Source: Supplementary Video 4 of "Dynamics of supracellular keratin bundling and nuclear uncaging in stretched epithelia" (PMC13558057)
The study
The authors grow confluent MDCK (dog kidney epithelial) monolayers in a microfluidic device on a porous membrane with low-adhesion circular footprints, 80 µm wide. Fluid pressure from the basal side lifts the sheet off each footprint into a dome, stretching its cells. They film the keratin intermediate filaments and also use computer models.

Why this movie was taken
It follows a group of neighbouring cells in one dome, not inflated before, under a 200 Pa pressure step. The cells express keratin-18–GFP, imaged by confocal microscopy and shown in inverted grey (darker means more keratin); the view is cropped, probably from a maximum projection. Coloured outlines are segmented cell borders, not a stain. Their colour gives each cell's average keratin angle in its outer half: 0° is parallel to the cell edge, 90° is perpendicular. Blue tones are lower angles; magenta marks cells past a set threshold. Printed clock 10 to 450 min, 23 frames (about 20 min apart if even). Scale bar 10 µm.

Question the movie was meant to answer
Does keratin organisation change in individual cells during hours of sustained stretch, and if so, how are changes arranged in space and time among neighbours?

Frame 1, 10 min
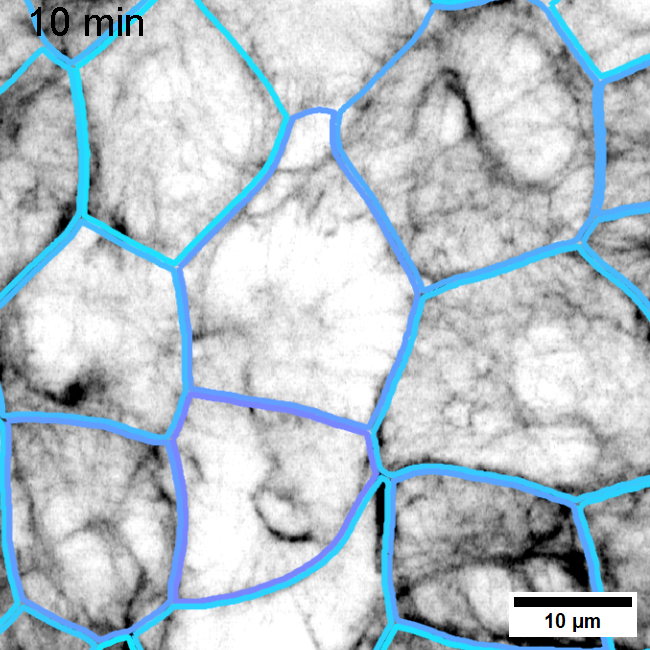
These MDCK cells form a continuous sheet in which actomyosin lies mainly along the cell cortex and adherens junctions join neighbours. Keratin filaments, obligate pairs of type I (here tagged keratin-18) and type II (typically keratin-8) chains, run through the cytoplasm, cage the nucleus and anchor to neighbours at desmosomes. In other MDCK sheets, keratin bundles are wavy and slack at small strain, then become loaded and stiffen the sheet at large strain (PMC11525174). Basal pressure now holds this dome under tension, and the experiment asks whether each cell's network reorganises over hours, and whether neighbours change together.

Ten minutes into the step, the networks look mostly like a fine, tangled mesh, although the cell left of centre already holds a small compact focus. Keratin is concentrated along several borders and at some vertices, and thicker bundles curve around pale, filament-poor ovals, the larger of which are probably nuclei. No cell has passed the angle threshold, so peripheral keratin is not yet strongly perpendicular to the edges. Cells already differ: the large central cell and the one below it have sparse keratin, with short strands reaching inward from the border, and the lower one has the highest angle here. Their paleness could reflect low reporter expression as well as a thinner network. With no unstretched frame, stretch cannot yet be blamed for these differences.

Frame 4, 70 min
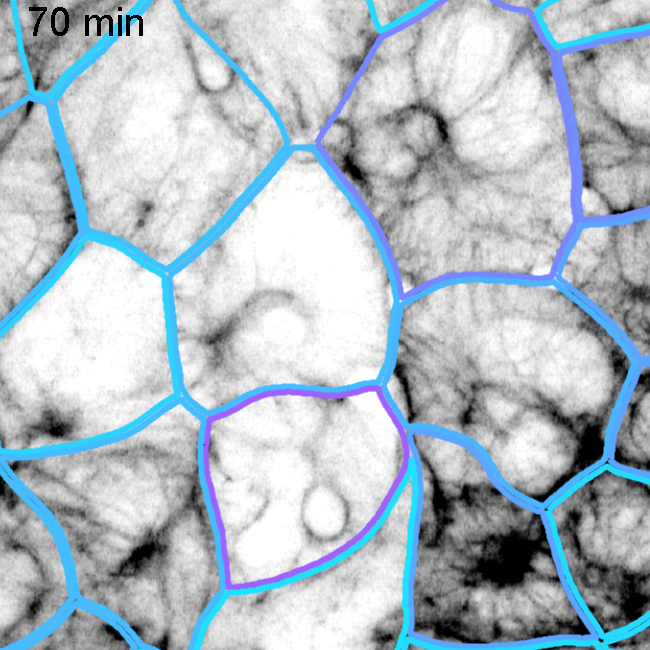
Individual networks are now reorganising, each on its own course. In the dense cell beside the lower central cell, the bundle that lay toward one border had drawn into a focus by 30 min, compact with finer strands spreading outward by 50 min; a fainter focus has formed in the lower-left cell. The dense cell's mean peripheral angle stays low, so radial strands do not dominate its outer half; at 70 min its upper outline bulges into its neighbour's paler network, so overlap or a segmentation error may affect that value.

The lower central cell's angle was nearly flat until 50 min, then rose, though only to about 60% of the angle scale. The upper-right cell is rising more slowly. The large central cell went the other way: its upper fringe of strands thinned, its angle fell and keratin curved around a pale oval about 5 µm across, small for a nucleus. Neighbours are therefore not changing in unison.

Filament bundling and inward transport, perhaps driven by actomyosin, could gather keratin while desmosomes hold its outer ends. Motor pulling is not required, however: keratinocytes retract keratin into straight radial bundles even when actin is disrupted (PMC7924876), so filaments pulled taut between fixed anchors are an alternative. Nothing here reports either, and ordinary turnover remains possible.

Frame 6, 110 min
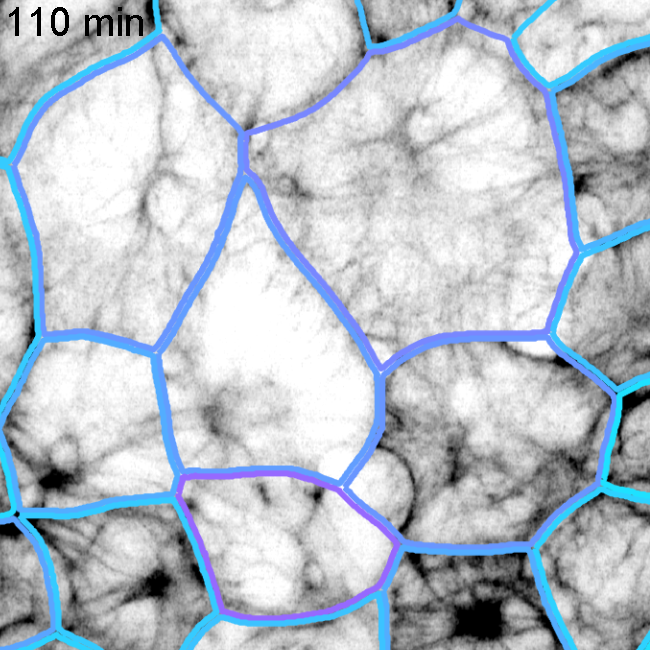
The networks are concentrating inward in several cells, but a strongly radial edge is not yet a stable state. At 90 min the lower central cell and the dense cell beside it both rose to about three-quarters of the angle scale, short of its top, where I place the threshold; by 110 min both had fallen back, the dense cell to its earlier low level. Its keratin focus persists, so the focus can outlast a high peripheral angle. Because its values before and after are alike, the single high reading at 90 min, when part of the cell lay outside the view, may be measurement noise.

The foci in the lower-left cell and the cell left of centre now carry radiating strands. The upper-right cell's curved bundle has loosened as the cell widened by about a quarter since 90 min; its keratin signal thinned mostly in proportion, so the paler network largely reflects spreading rather than loss.

The sheet also remodels: by 110 min the outlines show the upper-left and upper-right cells touching and the large central cell separated from the cell above it, a neighbour exchange. Actomyosin-driven junction remodelling, probably under tension, could do this, so shape changes may also alter the angles.

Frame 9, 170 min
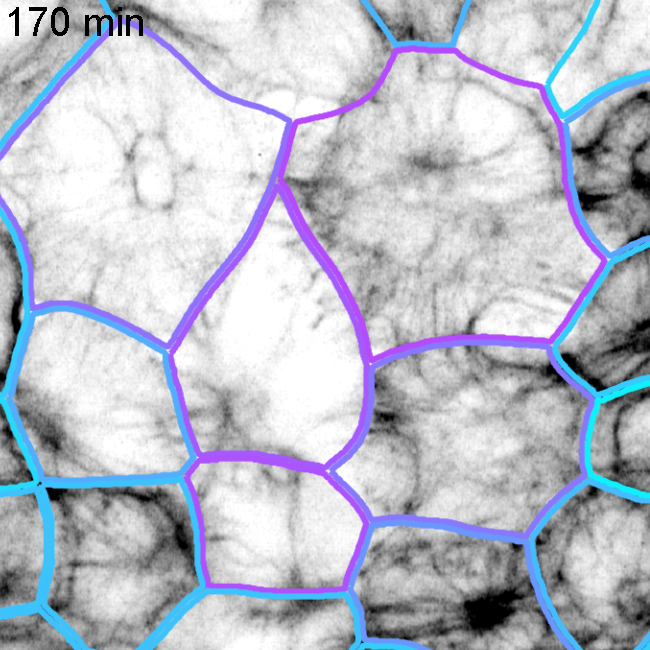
Raised keratin angles are becoming a property of a connected patch rather than of isolated cells, although no cell has reached the top of the angle scale. The lower central cell rose again by 130 min and has eased to about two-thirds of the scale; the upper-right cell climbed sharply by 150 min, once its strands had formed a rosette around a central focus, and remains there at 170 min. The large central cell, which touches both, then rose to a similar level. The upper-left and middle-right cells are climbing too, to just over half, the former with fine strands fanning from a small keratin ring.

All three patch members have lost projected area since 110 min while their angles rose, so the rise does not simply follow further cell spreading, though projection of a curved dome limits this reading. Desmosomes could pass tension between neighbouring networks, which would favour such clustering, but shared dome tension or similar cell shapes could do the same.

Foci are not one-way: the lower-left cell's focus was drawn out into a band and is gone, and that of the cell left of centre has smeared toward its outer border; both cells keep low angles. The dense cell keeps its focus yet stays at half the scale or below, so a focus alone does not make the periphery radial.

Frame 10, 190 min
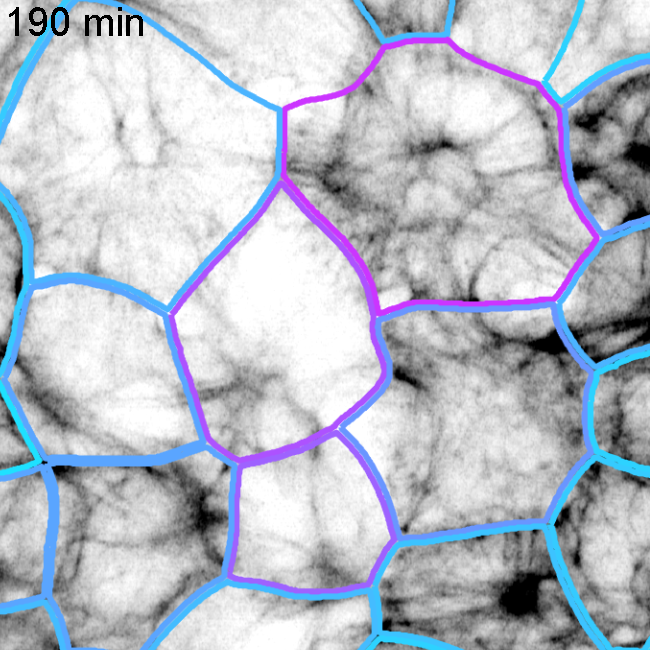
The radial tendency is sharpening in the core of the patch but not spreading outward. The upper-right cell's keratin has condensed into a darker central focus with distinct spokes, and its angle is now the highest in the group, about four-fifths of the scale. The large central cell holds at about two-thirds while a small focus with strands reaching the border emerges in its lower half, which suggests bundling and inward gathering. The lower central cell has slipped slightly. The upper-left and middle-right cells have fallen back clearly, so the climb I noted at 170 min was transient, and contact with a radial cell is not enough to sustain one.

One caution: the border between the upper-right and middle-right cells is now drawn across a pale oval, probably a nucleus, so overlap or mis-segmentation may exaggerate their divergence.

Junctions keep remodelling. The outlines suggest that the large central cell again touches the lower-left cell, as it briefly did at 70 min, separating the cell left of centre from the lower central one by about 2 µm. The lower-left cell again shows a keratin focus, near that shifting border.

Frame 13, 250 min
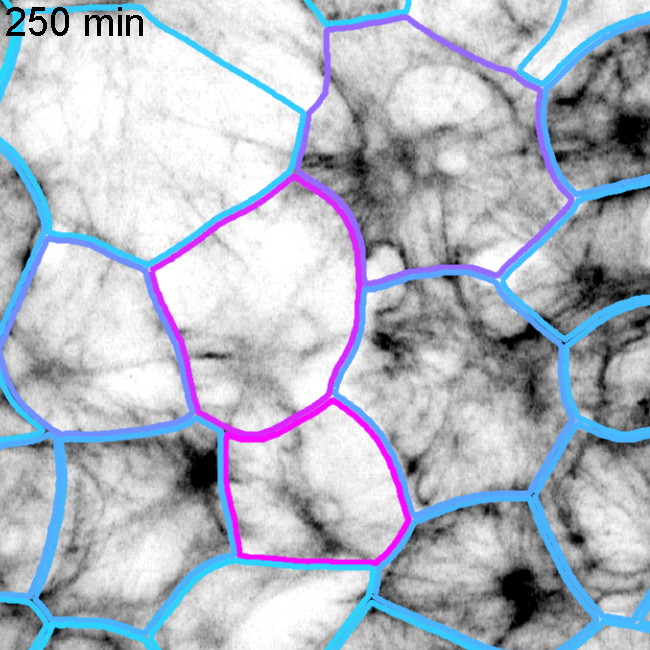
The radial patch persists, but its strongest members change, so it looks like a shifting balance rather than a switch each cell throws once. The upper-right and large central cells peaked together at 210 min, when the large central cell became the first to reach the top of the angle scale; it has since eased. The upper-right cell declined further as its compact focus loosened into a broader mass nearer the large central cell, although spokes still reach its lower border. The lower central cell dipped at 230 min, then rose almost to the top at 250 min as its keratin drew into an oblique bundle across the cell. The middle-right cell rose only briefly, at 230 min.

Keratin is also leaving a place: the corner of the large central cell where it meets the upper-left cell and the cell left of centre has emptied by 230 min, while keratin elsewhere in that cell increased. Filaments bundling away from the corner would do this; an excluding organelle is another possibility.

At 230 min, strands on either side of the upper-right/middle-right border lined up, as desmosome-linked networks would, though overlap of the cells could look the same.

The lower-left cell's focus is compact but sits against its border, and its angle stays low. The cell left of centre has regained a focus with fanning strands and is rising modestly. Pulling against bundling and turnover could cause such cycles, but none is measured here.

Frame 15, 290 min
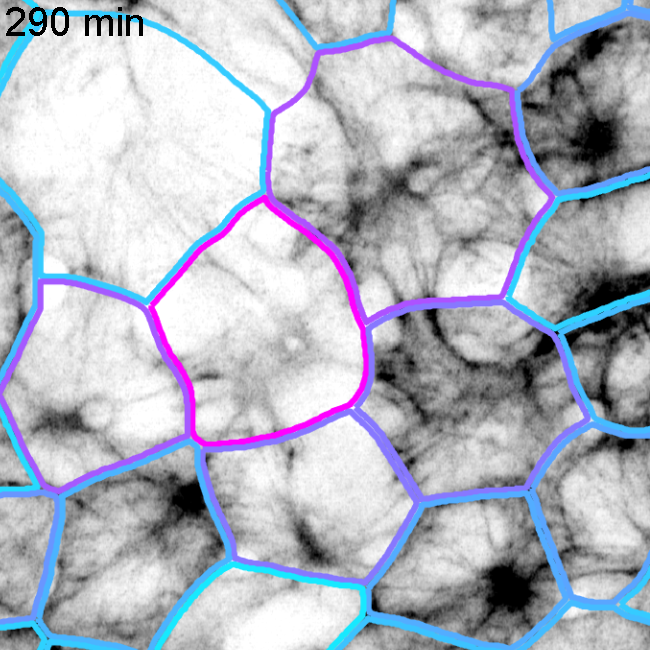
The radial organisation is now centred on the large central cell, while its partners trade places around it. That cell returned to the top of the angle scale at 290 min as its keratin formed a rosette around a small pale spot, with spokes running to the border. Its network has also filled in: the nearly filament-free part, about two-fifths of the cell at 210 min, is now about one-fifth as strands cross its upper half, yet the corner beside the upper-left cell and the cell left of centre stays empty. The lower central cell had fallen to little over half the scale by 270 min and stayed there, though its oblique bundle remains. The cell left of centre climbed steadily as its focus condensed, and the middle-right cell rose too. The upper-right cell rebounded at 270 min, below its 210 min peak, and slipped again.

In the small cell at the right edge, keratin gathered along its lower border while its angle stayed low, as expected if bundles lie along an edge rather than across it.

A keratin-rimmed oval, probably a nucleus, straddles the upper-right/middle-right border, so overlap or mis-segmentation still clouds both values.

The large central cell's contact with the lower-left cell has shrunk almost to a four-way vertex, so the earlier neighbour exchange may be reversing.

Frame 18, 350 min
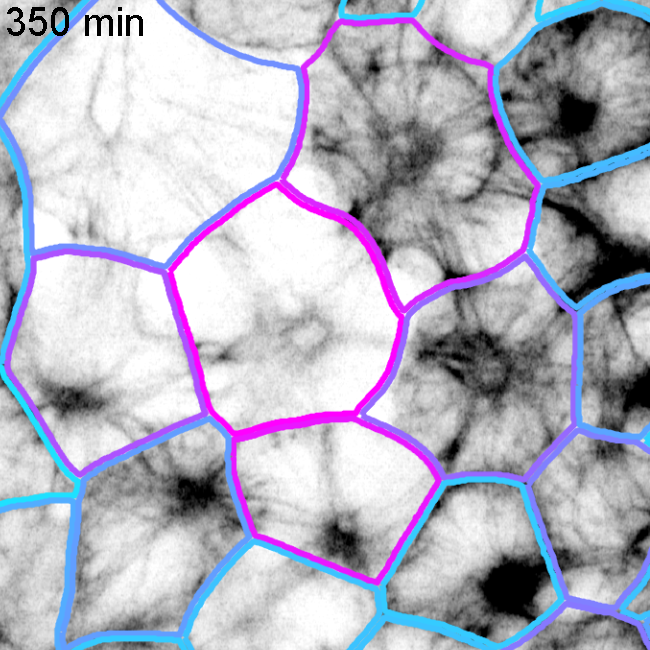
The radial patch again spans a connected trio: by 350 min the large central cell is at the top of the angle scale and the lower central and upper-right cells are just below it. The lower central cell changed most: its oblique bundle condensed into a focus near its lower border, with a strand still reaching toward the large central cell, as its angle rose. The upper-right cell dipped at 330 min, then recovered as spokes fanned from a broad central mass. The middle-right cell gathered keratin around a small ring with spokes, yet its angle slipped. The dense cell's focus grew from about 11 to 18 µm² while its angle stayed low, and the cell at the upper right edge likewise pairs a large focus with a low angle, so inward gathering and peripheral alignment remain partly separate.

The keratin-depleted corner of the large central cell has grown into a rounded pale zone around the vertex, now including the adjoining parts of the cell left of centre and the upper-left cell. Bundling in all three could clear it, perhaps because filaments are held along the edges rather than at the corner, but desmosomes are not labelled.

A thick bundle in the cell at the right edge now continues across the border into the upper-right cell, perhaps through desmosomes, though cell overlap could produce the same arc.

The large central cell's contact with the lower-left cell is back to about 2 µm, so this junction is fluctuating around a four-way vertex.

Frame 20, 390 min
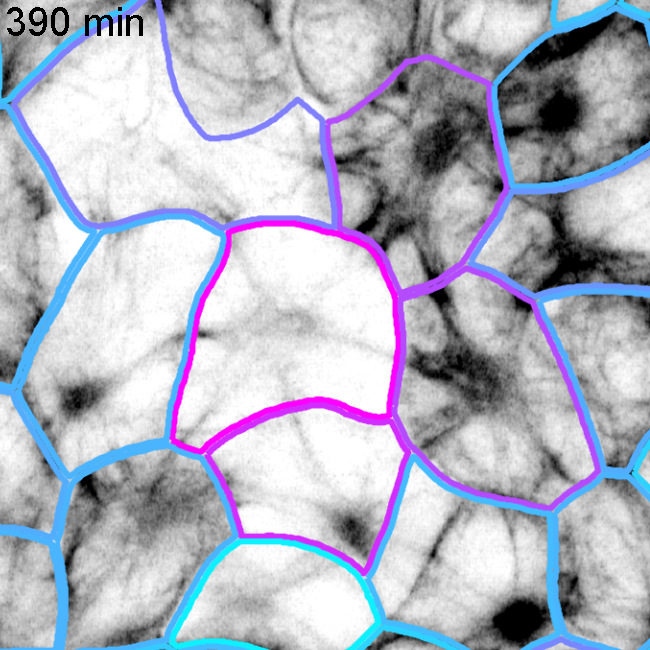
The trio seen at 350 min has not held: by 370 min the upper-right and lower central cells had dropped well down the angle scale, and both recovered only partly by 390 min. Only the large central cell stays at the top throughout, even as its small ringed rosette dissolves and fine strands stretch toward its borders, so a compact centre is not required for a radial periphery. Its depleted corner is still empty at 370 min.

The cell left of centre reached the top of the scale at 370 min, then fell to a low angle by 390 min with its focus intact. Its outline had become much taller, leaving the focus near one end, so shape change or redrawn borders probably drove much of that swing. The upper-left and upper-right outlines also lost area in this frame, as the cell above reached down over the upper-left cell, so 390 min angles need caution.

The lower-left cell's focus dispersed mostly after 370 min, suggesting that bundled keratin can loosen within tens of minutes. The middle-right cell's ring spread into an oblique mass, and a thick strand appears continuous into the upper-right cell, through desmosomes or cell overlap.

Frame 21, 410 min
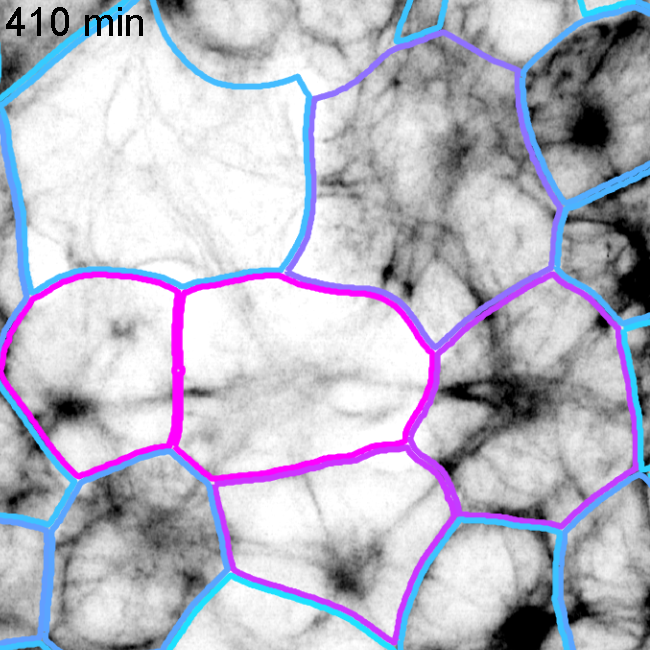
Keratin bundles now run on a common line across three neighbouring cells, the clearest alignment between networks so far. From the focus in the cell left of centre, a strand reaches the shared border, continues through the large central cell, and points toward the middle-right cell's mass, which has sharpened into a star with spokes. The large central cell has widened along this line and stays past threshold. Desmosome-linked networks sharing tension would produce this; overlap or parallel elongation of the cells could mimic it.

The cell left of centre is back past threshold as its outline shortened again and the upper-left cell's border moved down. This strengthens the suspicion that its drop at 390 min came largely from shape or redrawn borders.

The upper-right cell's central mass has dispersed into a mesh and its angle fell. However, its outline now takes in a whole pale oval, probably a nucleus, beside the right-edge cell, so redrawn borders may contribute. The lower central cell's focus shows more spokes, with little angle change.

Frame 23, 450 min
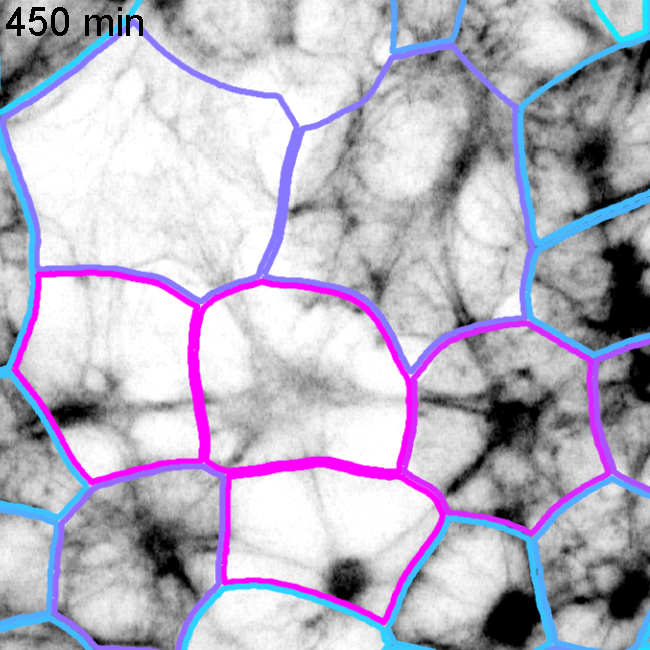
The radial state now spans its largest connected patch: at 430 min the large central cell is at the top of the angle scale, and the left-of-centre, middle-right and lower central cells are all close beneath it. At 450 min three cells (large central, lower central and left of centre) reach the top together for the first time, while the middle-right cell has slipped below. Given the earlier reversals, two frames do not prove this is stable.

Inward bundling accompanies the rise. The lower central cell's keratin condensed into a small ring, then a compact focus, while the middle-right cell's star darkened and kept thick spokes to its borders. In the large central cell, a few spokes meet in a diffuse hub with rounded, nearly filament-free lobes between them, as if keratin had zipped into bundles and vacated the space between. The lower-left cell gathered an oblique focus and is climbing, still well below the top.

The line of bundles across three cells persists although the large central cell has shortened along it, which weakens parallel elongation as its cause and favours networks coupled through desmosomes, though overlap remains possible. The upper-left cell's strands also converge near the vertex where strands enter the large central cell.

Over the movie, reorganisation is gradual, reversible and spatially clustered, but without an unstretched control here, stretch cannot be isolated as the cause.

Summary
Basal pressure keeps the dome's cells under tension. Their cytoplasmic keratin networks, joined across borders by desmosomes in known MDCK biology, reorganise over hours. At 10 min the networks are mostly tangled meshes, with one small focus in the cell left of centre; further foci form from 30–70 min. Angles rise briefly in two cells at 90 min, and by 170 min the upper-right, large central and lower central cells form a patch of raised angles, still short of the threshold, taken here as the top of the angle scale. The large central cell first reaches it at 210 min and stays there from 290 min, while its neighbours rise and fall. The cell left of centre reaches it at 370 and 410 min, and at 450 min the large central, lower central and left-of-centre cells are there together. Meanwhile a keratin-depleted zone opens around one vertex of the large central cell from about 230 min, and neighbours exchange contacts. Filaments pulled taut between fixed anchors and then bundling, actomyosin pulling, and turnover could each contribute; none was measured. Some angle swings, notably at 390 min, probably reflect redrawn borders or overlapping cells.

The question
Partly answered. Keratin organisation does change in individual cells: compare the meshes at 10 min with the spokes and foci at 250 and 450 min. Timing differs between cells, and reversals are common (110, 230–290, 370–390 min), so the change is gradual and fluctuating, with a net shift toward radial networks in several cells. Spatially, the most radial cells adjoin one another (170, 350, 430–450 min), but contact with a radial cell does not guarantee the state. The large central and middle-right cells became radial while losing projected area, so the change does not track further spreading, though hours of held tension could still drive it. One small patch cannot show that clustering exceeds chance or spreads between cells. The paper's other live movies follow this same patch, so they supply no unstretched control, and neither sustained stretch nor tension transfer can be established as the cause. The companion simulation shows that stretch can gather keratin into a star-like bundle structure, which makes a stretch-driven route plausible but does not prove it here.

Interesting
A keratin-free zone grows at the vertex between the large central, upper-left and left-of-centre cells: the central cell's corner is empty by 230 min, and by 350 min the pale zone includes all three cells. Perhaps filaments zip into edge-anchored bundles and vacate the corner. That it forms is clear; the mechanism is a guess. Desmoplakin and membrane imaging in z-stacks would test it.

Bundles line up across three cells at 410–450 min, suggesting that desmosomes couple their networks. Confidence is moderate, because overlap could mimic this. Cutting one bundle with a laser and watching for recoil next door would test it.

The sparse-keratin large central and lower central cells become strongly radial, whereas the dense cell, and another at the upper right edge, keep large foci with mostly low angles. Perhaps a thin network is remodelled more easily, or a dense mesh masks radial strands in the average. Confidence is low, as paleness may reflect reporter expression. Endogenously tagged keratin, with angles measured per filament, would separate these.

Some foci pass through a small keratin ring around a pale spot (upper-left cell at 170 min, large central cell at 290 min, lower central cell at 430 min). The rings are clear, but whether they enclose an organelle or a centrosome-associated structure is a guess; centrosome and membrane markers would test it.

